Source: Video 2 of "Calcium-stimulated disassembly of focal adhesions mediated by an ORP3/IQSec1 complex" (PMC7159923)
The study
The authors study how integrin-based focal adhesions, the contacts that link a cell to the matrix beneath it, are regulated in migrating human cells. They focus on IQSec1, an exchange factor that activates Arf-family GTPases, and use knockdown, live imaging and migration assays.

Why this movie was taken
It shows the knockdown condition, to be compared with a control-cell movie made with the same marker and timing. The cell is a human MDA-MB-231 breast cancer cell depleted of IQSec1 by shRNA and expressing GFP-paxillin (green), which labels focal adhesions. There is one panel and one colour. Cells were plated on fibronectin-coated glass and imaged live at 37°C by spinning disc confocal microscopy with a 60X objective, one frame every 15 s for 60 min. The file has 721 frames, so each acquired frame probably appears about three times. No clock is visible in the two frames seen. Scale bar 10 µm.

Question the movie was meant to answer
How do the paxillin-labelled adhesions, and the cell as a whole, behave over an hour when IQSec1 is depleted?

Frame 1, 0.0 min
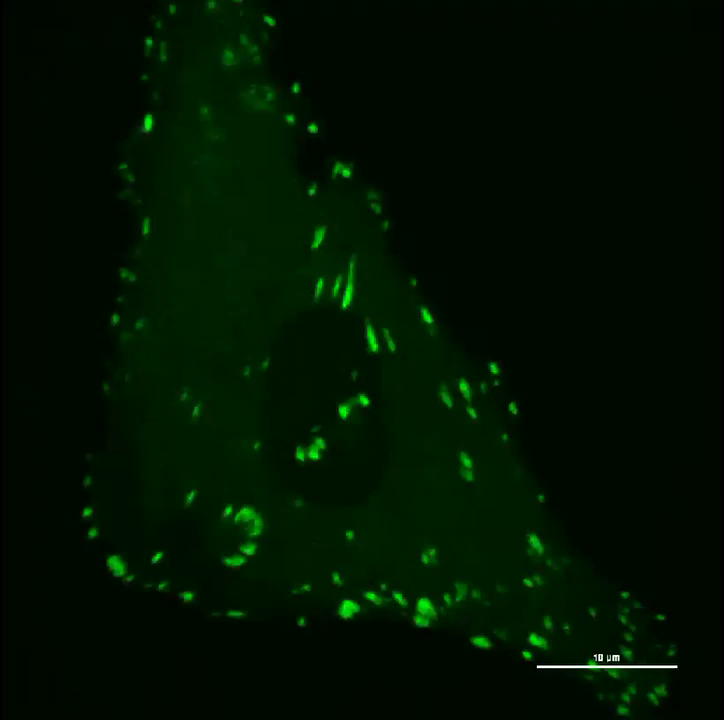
This breast cancer cell grips fibronectin through integrins, whose cytoplasmic tails recruit paxillin, talin, vinculin and other adaptors that couple them to actin. GFP-paxillin therefore marks each adhesion. In a migrating cell, small contacts form behind the advancing edge, and some mature under actomyosin tension. They must later disassemble, partly through integrin endocytosis, for the cell body and rear to follow. IQSec1 loads GTP onto Arf GTPases, which control membrane traffic and actin, so the experiment asks whether its loss alters this assembly and release cycle, and with it cell movement.

At the start, the depleted cell is well spread and anchored on many sides. Discrete adhesions line its margins and crowd the tapering extension at lower right, while straight to inwardly curved edges between anchored corners suggest contractile tension. Most contacts are short, but several near the nucleus are elongated, up to about 4 µm, probably aligned with stress fibres. Others persist well inside the margin, beneath the paxillin-poor nucleus and in a curved cluster near the lower edge, perhaps older contacts that have not been cleared. No broad lamellipodium is obvious, though paxillin would show one poorly. One frame cannot reveal turnover or direction of travel, and abnormality can be judged only against the control.

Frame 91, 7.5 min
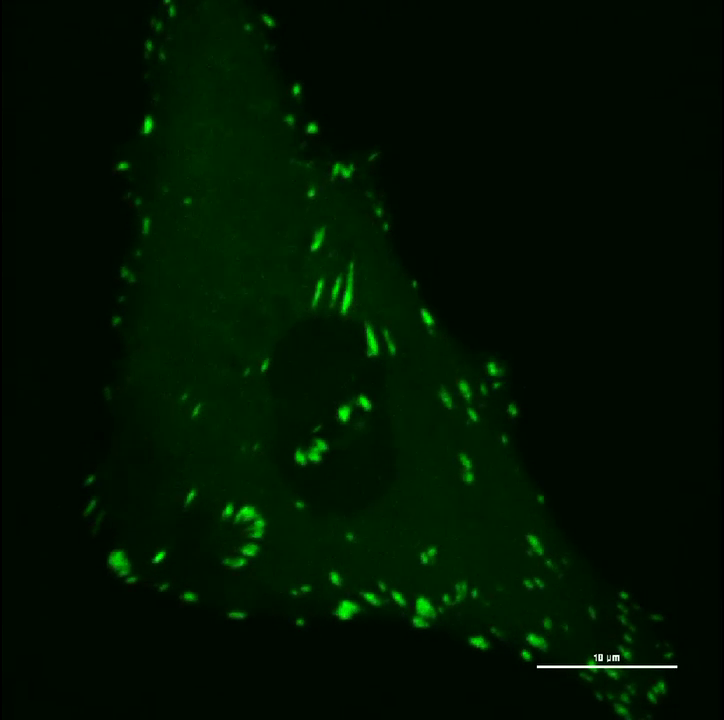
The depleted cell stays almost locked in place: most adhesions persist at the same sites for 7.5 min, and most of its outline barely shifts. The contacts beneath the nucleus and the curved cluster hold both their places and their paxillin even as the nucleus drifts slightly, by about half a micrometre, which supports their being bound to the substrate. This stability fits slow disassembly, but short-lived paxillin exchange within an adhesion would be invisible here.

Turnover has not stopped. The hazy paxillin patches inside the broad upper arm fade within the first few minutes, and several weak contacts along its neighbouring margin are lost. At the rounded rear-like corner, dot-like contacts give way to slimmer, elongated ones, probably remodelled under tension. On the opposite margin, the notch beneath the arm begins to fill from about 5 min, its edge gaining a little over 1 µm with hazy paxillin behind it, and a small new contact appears at the tip of the same local protrusion. The long adhesions beside the nucleus slide only a few tenths of a micrometre toward it, perhaps pulled by actomyosin.

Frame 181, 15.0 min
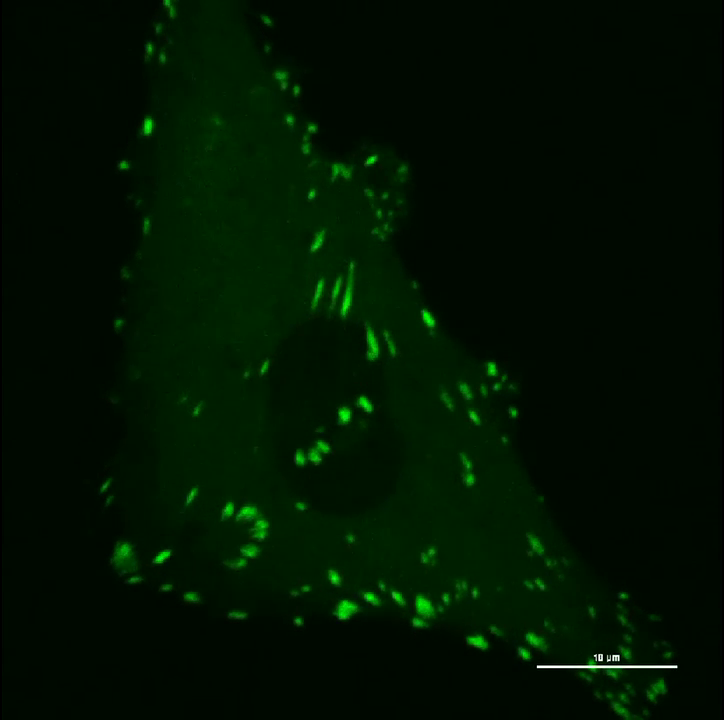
The depleted cell can still protrude and build new adhesions, but it does so locally while its older contacts stay in place. From about 9 min, the margin beside the small contact noted earlier bulges outward by roughly 2.5 µm. Diffuse paxillin there resolves into a cluster of small puncta, as expected if actin polymerisation pushes the membrane out and integrins engage fresh fibronectin beneath it. The top of the bulge stops advancing by about 14 min, but its outer side is still moving forward at 15 min, and the puncta have not elongated. The contact at the original tip has brightened without moving, so it has probably been reinforced. New contacts also form along the margin above.

On the opposite side, the edge near the rounded corner draws in: its slim contacts now lie about 1 µm further inward, by sliding or replacement, and weak neighbours fade. The corner's large contact begins to smear outward from about 12 min as its dense part shifts inward. The contacts beneath the nucleus, the curved cluster and the long adhesions persist almost unchanged. Assembly therefore continues without normal IQSec1 levels, while long-lived contacts may restrain the cell body; only the control can show whether their lifetime is abnormal.

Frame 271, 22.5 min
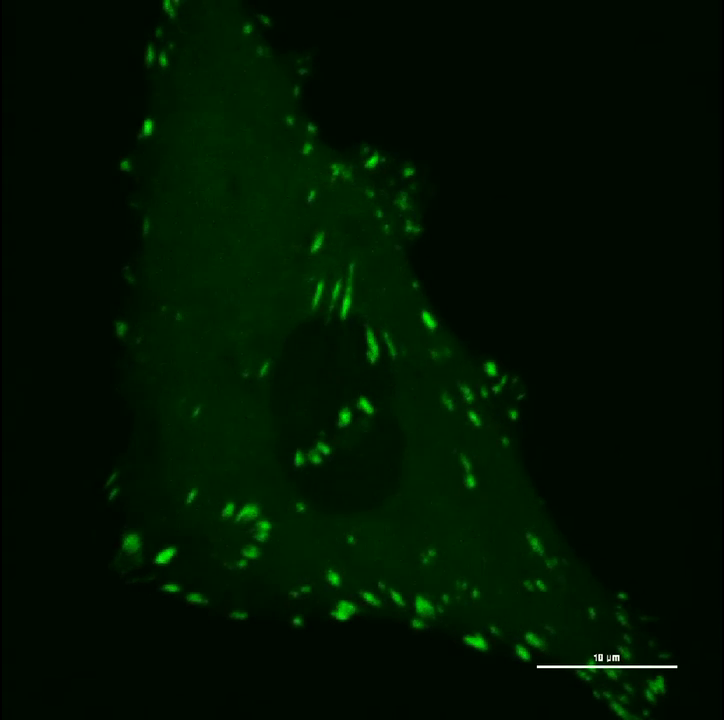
The depleted cell remodels its edges while its interior anchors hold position, although some now begin to lose paxillin. At the rounded corner, the large contact shifts almost 1 µm inward, leaving a fading paxillin trail on its outer side. This suggests treadmilling, with the outer end disassembling while the inner end grows, probably under actomyosin pull, although bodily sliding could look similar. A small contact just outside it fades and the adjacent inner contact enlarges by about half, so tension may be moving onto the next anchor.

The bulge's outer side advances until about 17 min, slips back a few tenths of a micrometre by 20 min, then moves forward again from about 21 min, mainly along its lower flank, by 1 to 2 µm. Many of its older puncta disappear while fewer, larger contacts appear nearer the new edge, so young adhesions can turn over without normal IQSec1 levels. Farther up that margin, a small protrusion forms fine puncta by about 17 min, then dims as older neighbours are lost.

Beneath the nucleus, one pair of contacts changes little while the neighbouring trio loses about a quarter of its paxillin in place. The long adhesions dim slightly and the curved cluster loses part of its lower limb. Mature inner contacts therefore clear slowly and unequally.

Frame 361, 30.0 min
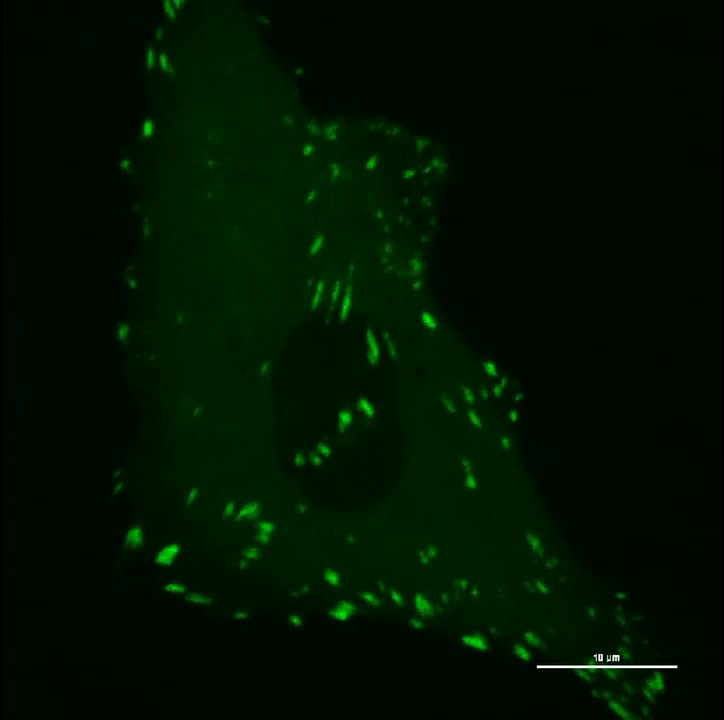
The depleted cell now turns its local bulge into a broader, lamellipodium-like sheet, so losing IQSec1 has not abolished sustained protrusion. A lobe filled with diffuse paxillin and fine puncta swells from the bulge's upper side, most clearly by about 26 min. It then spreads sideways to bridge the notch beside the upper arm, while the lower flank fills in. The edge gains about 2 µm, probably driven by branched actin polymerisation, with nascent adhesions forming behind it. Most stay small and some vanish, suggesting little maturation under tension. The stronger contact near the bulge's original tip stays fixed as the edge passes it, then shrinks and dims, consistent with disassembly.

Farther up the arm, several marginal contacts disappear as the edge smooths, and contacts along the outer side of the tapering extension also fade. At the rounded corner, the large contact moves only about 0.5 µm further inward and its outer trail fades, while its inner neighbour keeps enlarging, to nearly 2 µm². The contacts beneath the nucleus, the long adhesions and the curved cluster barely move, but they are not static: the trio beneath the nucleus loses about a third of its paxillin, and the long adhesions and curved cluster about a quarter. The cytoplasm scarcely dims, so bleaching is unlikely to explain this; these anchors are probably disassembling slowly in place.

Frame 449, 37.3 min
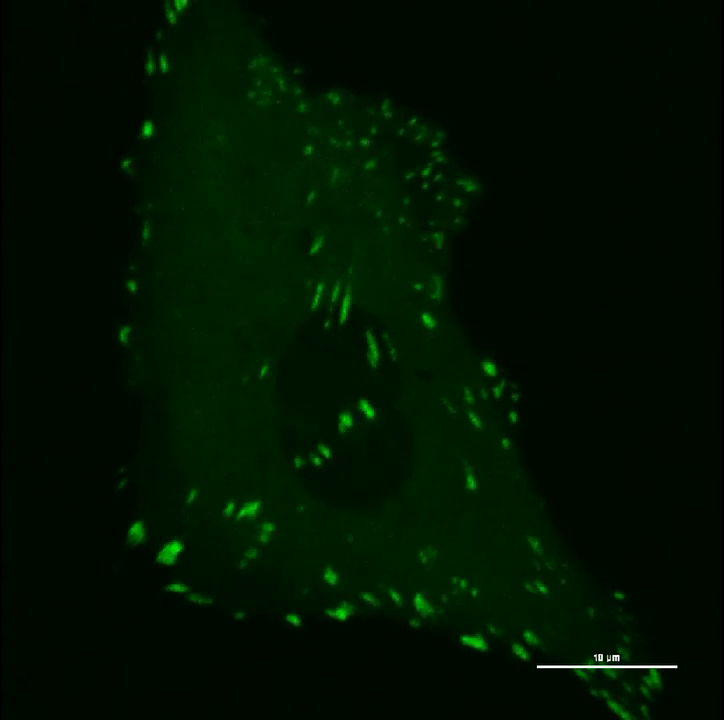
The depleted cell keeps extending its sheet, and the adhesions beneath it keep turning over. The upper edge swells outward from about 31 min by 1 to 2 µm, while the outer corner advances slowly and then pushes forward faster from about 35 min, gaining roughly 3 µm over the interval. This shifting advance suggests successive local bursts of actin polymerisation. Fine puncta repopulate the zone behind the edge but stay short, while a cluster at the lower flank vanishes by about 34 min. New contacts form there by 37 min as that margin moves outward.

A separate patch of puncta appears at the neighbouring arm margin by about 35 min and extends inward by just under a micrometre. This probably reflects fresh attachment, though paxillin alone cannot exclude podosome-like structures.

Among older contacts, a slender one beside the nucleus and part of the curved cluster dim, so some inner contacts are slowly disassembling, while the inner contact at the rounded corner still enlarges. Those beneath the nucleus remain fixed as its outline shifts by about half a micrometre toward the protruding side. Rear retraction stays minimal, so the cell spreads rather than translocates.

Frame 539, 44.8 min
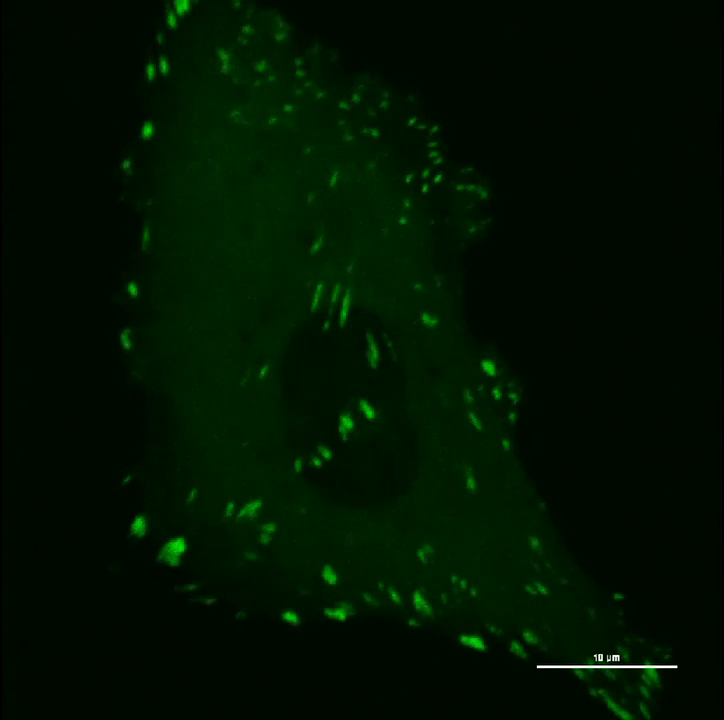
The depleted cell now broadens its protrusive front along the upper arm, whose edge advances 2 to 3 µm as puncta form beneath it. Behind that edge, the patch noted earlier opens into a ring about 3.5 µm across by 39 min, breaks up by about 40 min, and spreads as broken arcs and scattered puncta by 42 to 44 min. Outward assembly with loss inside probably explains this, making a podosome-like rosette or actin-wave-associated contacts more plausible than ordinary fresh attachment; in other MDA-MB-231 cells, paxillin accompanies outward-expanding actin rosettes on the ventral surface (PMC4370635). An actin or matrix-degradation marker would be needed to decide.

Across the older sheet, many inner puncta disappear while a group near the outer corner persists. One farther inside stays slim and elongated, so some small contacts survive. The lower-flank contacts vanish by about 41 min as that margin edges outward, showing rapid turnover of young adhesions.

Below the rounded corner, two slim contacts fade, and the curved cluster loses over a third of its remaining paxillin, while the corner's inner contact reaches about 2.7 µm². Most contacts beneath the nucleus and the long adhesions hold, dimming only modestly, as the nucleus drifts roughly 0.5 µm over them, so front assembly remains poorly coupled to rear release.

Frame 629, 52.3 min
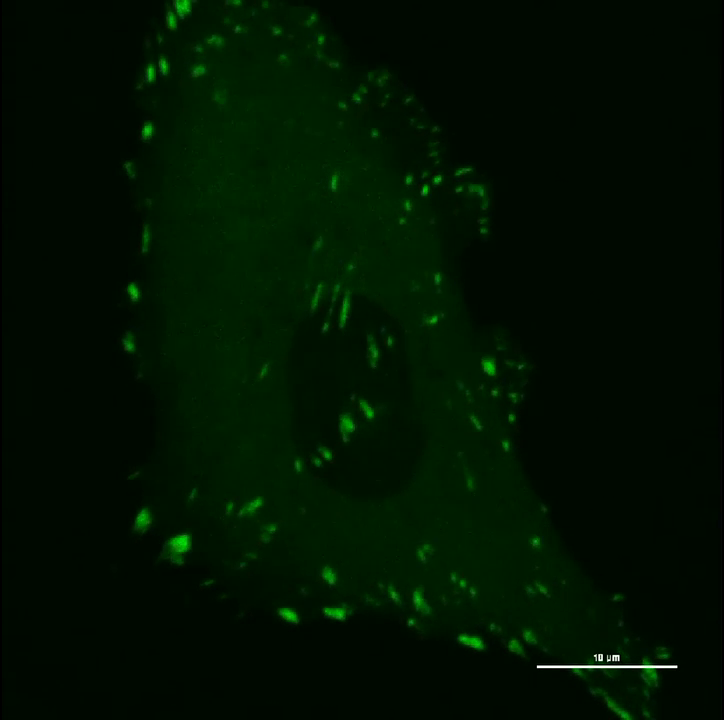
The depleted cell shifts from extending its sheet to sorting the young adhesions beneath it. Many inner puncta vanish by about 49 min, leaving most near the edge, which gains up to 2 µm along the upper arm. At the outer corner advance largely stalls, while puncta there brighten into a short arc by 52 min. Local reinforcement by integrin clustering is plausible. The slim contact farther inside also persists, so survival varies. Fragments of the former ring disperse and new puncta appear deeper in the arm, consistent with its transient nature.

Farther down the protruding side, the margin bulges by about 1 µm from about 48 min past a bright contact that stays put, while smaller neighbours fade.

At the rounded corner, the two largest contacts move another 0.4 to 0.6 µm inward, one trailing dim paxillin, suggesting continued treadmilling or sliding. The inner of the two has stopped growing and begins to shrink. The nucleus drifts up to 1 µm toward the upper arm over contacts that stay in place but lose a fifth to a third of their paxillin, now including the pair beneath the nucleus that had been most stable. Rear movement is therefore slow but real, and the inner anchors are weakening without letting go abruptly.

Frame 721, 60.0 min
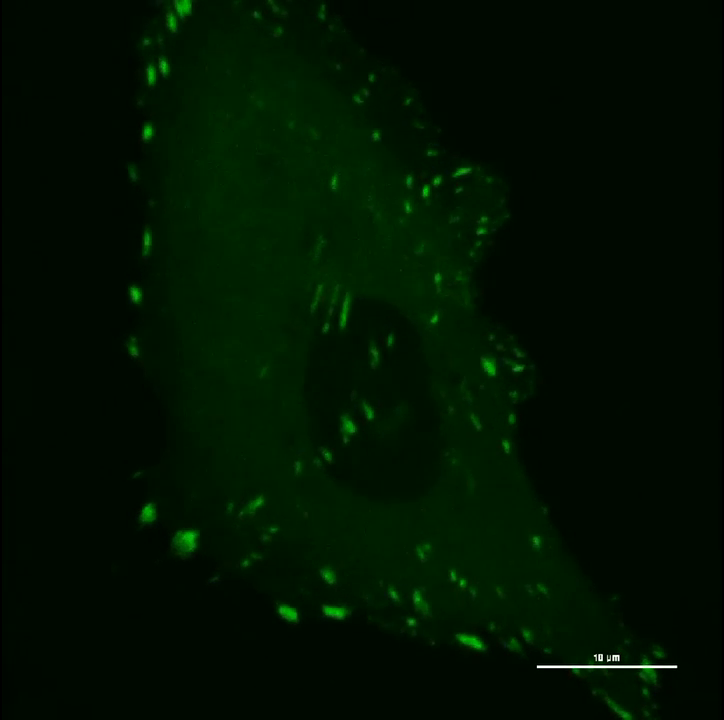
The depleted cell ends the hour still protruding, while its old anchors hold their places but keep losing paxillin. At the outer corner, the arc gathers into a dense patch on the advancing edge by about 55 min, which splits and fades by 58 min as the edge gains roughly 1.5 µm, so the reinforcement proposed earlier was brief there. A neighbouring elongated contact and the small group farther inside survive. The concave margin below the corner fills out by about 1 µm over hazy, short-lived paxillin patches, and the next bulge gains slender contacts. Along the upper arm, many puncta fade, and those deeper inside disperse.

The nucleus moves a little over 1 µm toward the protruding side while the contacts beneath it and the long adhesions stay put. Meanwhile, the opposite margin bows inward and the rounded corner's contacts creep inward by about 0.5 µm, losing their trail, probably under actyomosin pull. The trio beneath the nucleus loses half of its remaining paxillin and is now barely visible; the neighbouring pair, the long adhesions and the corner's inner contact lose about a fifth to a quarter. Over the hour, young adhesions turned over quickly while many larger ones endured, fading over tens of minutes, and the cell barely translocated. This fits slow disassembly of mature adhesions rather than its absence, but attributing it to IQSec1 loss requires the control.

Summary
Integrins anchor this IQSec1-depleted cell to fibronectin, and GFP-paxillin marks the adhesions that link them to actin. Movement requires new adhesions at the front and release of old ones behind. From about 9 min, a small bulge forms fresh puncta, pauses after about 17 min and resumes from about 21 min. From 26 min it broadens into a sheet, then advances in local bursts to 60 min, by about 8 µm in total. Young puncta often vanish within minutes. Larger adhesions beneath and beside the nucleus stay within 1 to 2 µm of their original sites for most or all of the hour, but they lose paxillin in place: by 60 min the long adhesions keep about a third of their starting signal, the curved cluster about a fifth, and one trio beneath the nucleus very little. Bright adhesion area roughly halves. The opposite margin bows in by roughly 4 µm, while the rounded corner's two large contacts creep inward about 3 and 4.5 µm. The nucleus drifts about 3 µm toward the protruding side. The cell thus shifts slowly, without a sudden release of its rear.

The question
With IQSec1 depleted, two adhesion populations behave differently: young puncta turn over rapidly beneath the advancing edge, while many larger contacts endure, slide or fade over tens of minutes. Of the contacts present at the start, about three quarters last 30 min and about two fifths can still be traced at the end. In the control movie, only about a fifth to a quarter last 30 min and none can be followed for the hour, while new contacts are short-lived in both cells (medians of about 4 to 10 min). The control cell also spreads a broad front, withdraws it and protrudes elsewhere, whereas this one keeps most of its anchored outline and its body moves only a few micrometres. The difference therefore lies in long-lived contacts rather than new ones, and fits slowed disassembly, not arrested disassembly. This is one cell against one, the control is about a third of the size and loses a third of its signal, and tracing crowded contacts is imprecise, so more cells and rescue are needed. Bleaching explains little of the dimming here, because whole-cell signal falls by less than a tenth.

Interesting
1. A paxillin patch in the upper arm opens into a ring about 3.5 µm across by 39 min, breaks into arcs by 42 to 44 min and disperses. It could be a podosome-like rosette or adhesions following an actin wave. In other MDA-MB-231 cells, hyperactive ARF6 promotes outward-expanding actin rosettes that contain paxillin, and inhibitory ARF6 reduces them (PMC4370635), so a ring here might reflect residual Arf activity or another exchange factor. I am confident of the ring, but unsure of its identity. Imaging F-actin, cortactin and fluorescent gelatin degradation would help.

2. The inner contact at the rounded corner enlarges about sixfold, to nearly 3 µm², by 45 min while moving inward, then shrinks, even as many interior contacts dim. Its peak paxillin signal does not rise, so it grows by adding area. Tension may be concentrating on it as neighbours weaken. I am confident of the growth, not its cause. Traction microscopy, myosin inhibition and photobleached marks on the adhesion could test load and separate treadmilling from sliding.

3. The nucleus slides over nearly fixed adhesions: by 60 min one long contact once beside it lies beneath it, and one formerly beneath it lies at its edge. These anchors may be weakly coupled to the nucleus. I am confident of the relative motion; labelling actin and disrupting LINC complexes would test coupling.

